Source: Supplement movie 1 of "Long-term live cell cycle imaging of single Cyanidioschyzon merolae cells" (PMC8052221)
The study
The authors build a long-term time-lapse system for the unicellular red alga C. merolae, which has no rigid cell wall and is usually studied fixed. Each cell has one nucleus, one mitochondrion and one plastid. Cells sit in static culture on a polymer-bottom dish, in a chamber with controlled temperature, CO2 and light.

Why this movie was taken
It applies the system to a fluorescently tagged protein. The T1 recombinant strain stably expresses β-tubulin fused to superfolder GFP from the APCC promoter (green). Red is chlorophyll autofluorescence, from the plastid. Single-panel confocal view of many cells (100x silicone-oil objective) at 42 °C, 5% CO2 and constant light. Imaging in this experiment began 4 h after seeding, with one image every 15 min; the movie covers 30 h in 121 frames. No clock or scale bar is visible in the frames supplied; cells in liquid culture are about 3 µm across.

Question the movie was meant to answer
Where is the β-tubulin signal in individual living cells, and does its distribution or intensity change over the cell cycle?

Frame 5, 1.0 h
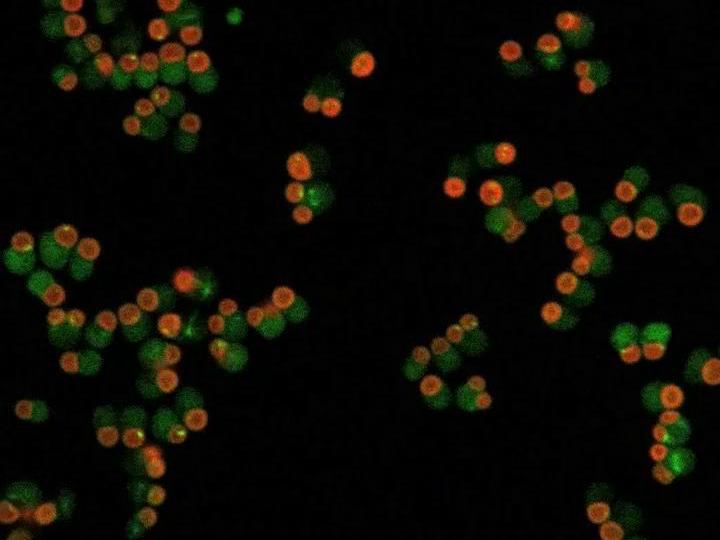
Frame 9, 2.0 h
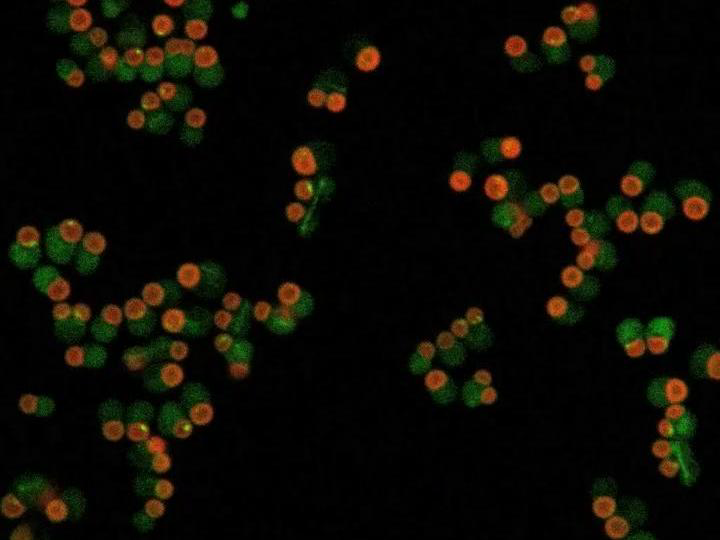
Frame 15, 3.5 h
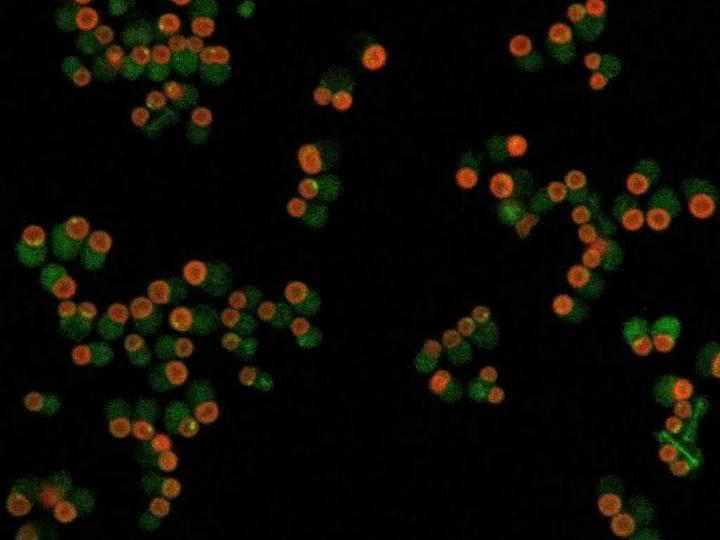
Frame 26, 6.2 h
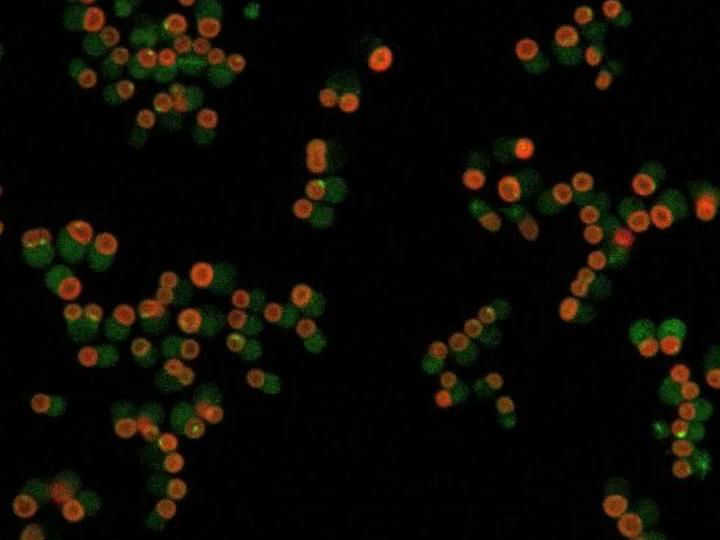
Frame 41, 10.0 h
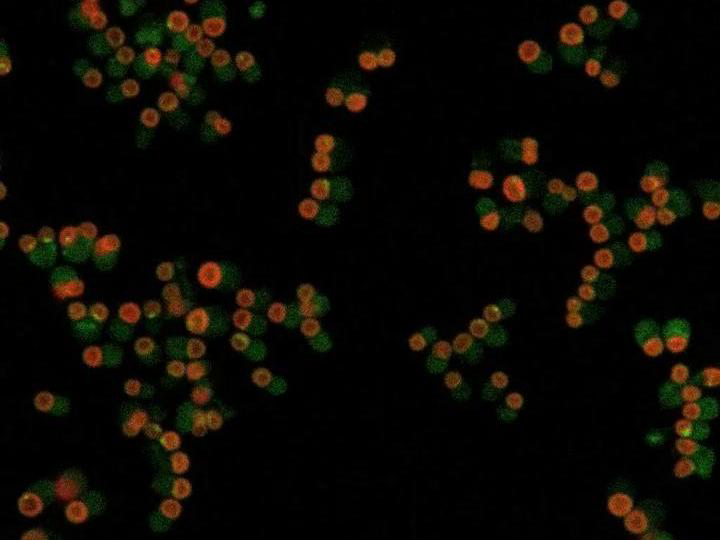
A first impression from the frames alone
Misaligned spindle precedes formation of a plastid-less, tubulin-bright body while both plastids stay with the partner. Seen: the bar shortens, regrows, tilts and pushes one end past the row of plastids between 2 and 4 h. Near 5 h a small tubulin-bright body without visible chlorophyll is left, and the partner keeps two plastids. Bars in cells that divide normally lie roughly parallel to the plastid pair. Inference: plastid partition depends on the spindle staying aligned with the divided plastids, and here that coupling failed. The body may be an anucleate fragment or a nucleated cell without a plastid. High fusion-protein level may have stabilised the spindle.

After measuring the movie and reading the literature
Spindle pushes off a cell fragment lacking plastid
In one living red-alga cell the division spindle grew out past both newly divided plastids, and one end separated as a small body with no visible plastid while its partner kept two plastids to the end of the movie, about 25 hours later.

C. merolae has one plastid, which divides before the nucleus, and each daughter normally gets one. In 1 cell here that failed in view; 0 of 6 comparison divisions did the same. What cannot be tested comes first: there is no DNA, membrane or mitochondrial marker, no depth series and no untagged control, so the cause is inference.

The cell began with two plastids and a bright tubulin structure. Its spindle lengthened by 2 h, collapsed a frame later, then regrew. From 3.25 to 4.5 h its upper pole moved out between this cell's upper plastid and the neighbour's lower one. At 4.5 h it was 37 px from the nearest plastid and both plastids lay in one half of the bar; in five clear dividing cells the distance was 15-23 px and the plastids lay in opposite halves. By about 5 h no bar joined the small round body left on the far side. It remained about 25 h, and the partner kept two plastids without visible division.

The body has no visible chlorophyll: its red/green ratio matches cytoplasm, while even blurred plastids are plainly red. The continuous spindle rules against an overlying cell.

The first reader's order, misalignment first, is not shown. The bar stayed 2-13 degrees from the plastid pair in the early marked frames, and reached 29 only as the pole left. But the marking error is about 15 degrees, so an early tilt is not excluded either.

Results against my reading: one further division, with an unsure plastid assignment, reaches 28 px. A second cell with a long-lived spindle shows 28 degrees of tilt, 31 px, and both plastids in one half in one frame, yet released no body by the end of the movie. So a long-lived, tilted spindle was not sufficient in the time seen. Other crowded cells divide normally.

I favour mechanical overrun through the only free gap in a cell held by the dish and by a neighbour dividing at that moment. A lost pole-plastid link is the main rival. Excess fusion protein may contribute, but the second long-lived spindle was in a dim cell.

All four source figures and the supplement were opened. The text mentions microtubule expansion and contraction and failed cytokinesis, possibly from adhesion, but I found no plastid-free body. Multi-chloroplast cells and long spindle-spanned bridges are known in C. merolae mutants, and plastid missegregation in Toxoplasma. Imoto et al. 2010 was not opened. I call it a new case of a known kind. A second plastid-free body, present from the first frame, has an unseen origin and is not counted as a repeat.

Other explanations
1. Loss of a molecular link between spindle pole and plastid (about 25%). For: pole and plastids end 37 px apart, both plastids in one half of the bar. Against: alignment in early frames resembles normal cells; no marker, untested.
2. High tubulin-sfGFP stabilises the spindle (contributor, about 25%, not exclusive). For: focal cell is second brightest of 80 peaks at frame 1 (103, median 42). Against: it is then in mitosis; A310 (85) divides normally; E225 is dim yet its spindle is also long-lived. No untagged control.
3. Body is a different overlying cell (under 3%). Against: green bar continuous from cell to body in frames 15-19.
4. Plastid hidden at another depth (under 5%). Against: both original plastids accounted for in the partner; blurred plastids are visible in this movie; no plastid signal in the body. Single plane, so not zero.
5. Light damage (possible contributor). The focal event is in the first 5 h; E225's is after 25 h. Green fades in old body, new body and partner alike.
6. Still joined by a bridge too thin or dim to see: cannot be excluded; no membrane marker. Nucleated or anucleate: cannot tell.

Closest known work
Nearest: PMC8052221 (source, opened): same movie; microtubule expansion/contraction and failed cytokinesis. Left as new: one traced case of a plastid-free body leaving a two-plastid partner.
PMC6925296 (passages opened): C. merolae CmDnm1 T139 mutants give one-sided mitochondria and multiple chloroplasts; same organism, different perturbation; no plastid-free body in passages read.
PMC7169423 (passages opened): mutant VPS4 in C. merolae gives long intercellular bridges, most spanned by the spindle; similar long spindle, but an abscission block.
PMC13639046 (passages opened): loss of Toxoplasma APP1 causes apicoplast loss and missegregation; same kind of outcome, different organism and mechanism.
PMC6424925 (passages opened): organelle division review; division machinery lets the host pass organelles to both daughters.
PMC11376382 and PMC13108849: opened with search words, no match.
Imoto et al. 2010 (spindle poles and organelle division in C. merolae): seen only as a citation, not opened, so it may hold closer cases.

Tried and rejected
Automatic bar detection and end fits: false bars and ends bleeding into neighbours. First hand marks were several px off in A310, D60 and E225; re-marked on gridded images with jitter. That withdrew two claims of my first draft: that both plastids were clearly in one half by frame 17, and that all comparators stay below 25 px and under 11 deg (F45 reaches 28.0 px; E225 30.6 px and 28 deg). Also withdrawn: that the angle data prove tilt follows overrun, and that no checkpoint acted. Blob search for chlorophyll-free bodies had many false hits; only (226,21) was kept. Early body areas in a check merged with neighbours. One plastid control missed its target and was redone.

